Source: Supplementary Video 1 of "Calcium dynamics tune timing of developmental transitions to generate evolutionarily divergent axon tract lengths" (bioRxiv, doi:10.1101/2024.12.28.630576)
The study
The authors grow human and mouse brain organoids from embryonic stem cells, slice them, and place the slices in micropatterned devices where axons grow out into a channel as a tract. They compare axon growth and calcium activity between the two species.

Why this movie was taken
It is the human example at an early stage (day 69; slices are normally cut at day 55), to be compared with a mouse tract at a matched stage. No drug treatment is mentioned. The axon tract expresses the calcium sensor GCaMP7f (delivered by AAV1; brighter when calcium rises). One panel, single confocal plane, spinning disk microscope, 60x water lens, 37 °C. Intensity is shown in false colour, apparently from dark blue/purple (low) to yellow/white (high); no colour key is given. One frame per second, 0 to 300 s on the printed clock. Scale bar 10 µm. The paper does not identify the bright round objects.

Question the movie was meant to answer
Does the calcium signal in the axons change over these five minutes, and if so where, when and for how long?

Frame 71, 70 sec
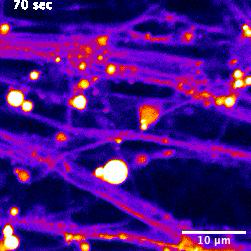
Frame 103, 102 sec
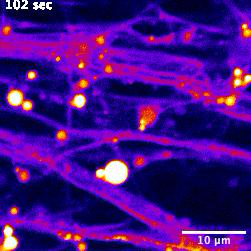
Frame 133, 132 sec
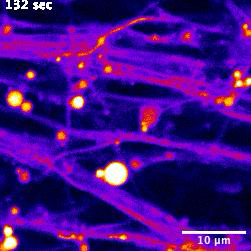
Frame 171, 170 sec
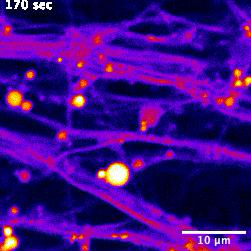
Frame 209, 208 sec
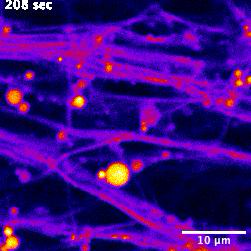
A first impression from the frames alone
A fading round body lies on a firing axon and seems to brighten with its transient. Seen: at 132 s the lit axon runs through this body, which looks brighter than at 128 s and 137 s. Before that it had faded from saturation like other round bodies. Inference: if the body belongs to this axon, at least some bodies are live varicosities continuous with an excitable axon. That argues against all of them being sealed blebs or debris. An axon passing above or below the body could give the same overlap.

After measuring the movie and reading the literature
A firing axon crosses a fading round body
A round fluorescent body in a human organoid axon tract seems to flash when an axon fires, but the extra light looks like the thin axon passing over it, so the flash is not evidence that the body belongs to that axon.

The tests that would settle this, a z-stack with a membrane label and a bleaching-exchange test, cannot be run on one confocal plane. What follows concerns one body, one axon and two events.

Round bodies fill with calcium-sensor fluorescence in this human organoid tract and fade over five minutes. If one flashed with a firing axon, it would suggest a living swelling and not a sealed bleb or debris. The first reader noticed such a case; I asked whether the body itself flashes.

The picture is as described. One axon fires at frames 118-120 and 131-135. In the second event its lit line runs within 0.3 px of the body's centre and pixels there brighten. The body is unsaturated then and drift is small.

The shape suggests the light is the axon's. The body is about 7 px wide; the added light is a 3.4 px stripe, as on the axon either side, with comparable total light. A body-wide signal accounts for 7% of the body's brightness, where event-free frames scatter within +/-21%. A compartment sharing the transient should have risen by roughly half. The first event is too weak to test this.

Some results go the other way. Pixels off the stripe rise by 4.7 in frame 132, about 1.8 SD; frame 135 alone gives an 18% body signal. The width match depends on an assumed colour table: in raw luma and green the flash is wider on the body than on the axon, though narrower than the body. The body sits close to the axon line for about 80 s.

Real varicosities can be recognised: in the synchronous human and mouse movies, five fitted strong responses were about as wide as the varicosity or wider. They were chosen for being strong. Most bright spots there (70 of 113 and 61 of 99 in the human bursts; 22 of 34 and 15 of 27 in the mouse) hardly respond, so silence does not prove a body is off the axon.

Seen: no body-wide flash above about 20% in one informative event. Inferred: an axon crossing an independently fading body (about 0.65). A silent attached swelling remains possible. This largely meets the first reader's own refutation condition and removes the support for the claim, without proving separateness.

The parts of the paper I read do not discuss these bodies, and Fig 3a plots other axons. Responding varicosities (PMC4080262) and spheroids on conducting axons (PMC9729106) are known, so nothing established here is new.

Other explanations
(1) An unresponsive swelling continuous with or attached to the axon (saturated sensor, buffering, narrow neck). For: near-perfect alignment; in Videos 3 and 4 most detected bright spots do not flash (70 of 113 and 61 of 99; 22 of 34 and 15 of 27 with response ratio <0.3), so silence does not prove a body is off the axon. Against: no positive evidence; the body drifts relative to the event path. About 0.24; not excluded. (2) The first reader's rival: a live varicosity sharing the transient. It predicts a body-wide flash of about half its brightness in event 2 (axon change about 45 over local signal 77; a check, a denominator that includes neighbours). For: alignment, frame 135, wider flash in raw luma/green. Against: event 2 body term 7%, 95% null range +/-21%. A weak sharing below 20% remains possible. About 0.09. (3) Noise, display, saturation or drift with no real extra light. Against: event 2 axon signal 36 SD, body unsaturated, drift small. About 0.02.

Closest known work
Nearest opened: PMC9729106 (passages): calcium imaging of axons with spheroids in an Alzheimer mouse; spheroids can block or delay conduction. Same: calcium transients in an axon with a round swelling; differs: demonstrated continuity, in vivo, disease. PMC4080262 (passages): GCaMP6s responses in cortical feedback axons and varicosities. PMC7508847 (passages): injured mouse axons form calcium-rich spheroids that rupture; no firing axon passes one. PMC4889576 (passages): spike-driven calcium transients in axon shafts. PMC13543906: abstract opening only. Left as new: nothing established; only an unproved overlap in one human organoid movie.

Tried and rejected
Event 1 as an independent replication: rejected, because its axon term (15.7) is inside the null range (maximum 19.5) and the expected body flash (local axon change about 18 over 76, 24%) is close to the detection limit. My first noise estimate (8% of the body, from detrended single frames) was too small; the matched null is 12% SD. Earlier firing with the body elsewhere: the 6 SD rise at frames 26-28 is moving bright material, not a line-wide flash. Luma and green widths: they do not give the clean match (flash 3.6-3.7 px on the body, 2.1-2.3 px on the axon, body 5.1); these channels are strongly non-linear at low signal, which can narrow the axon, so I use the colour-table inversion, but the width match depends on it. Weaker signal left of the body (right 59, left 8 at frame 118; 49 and 21 at 119; 78 and 36 at 132) as altered conduction: the drop starts before the body and depth or overlap could cause it. Video 2 body response: mask had moved onto the lit axon.

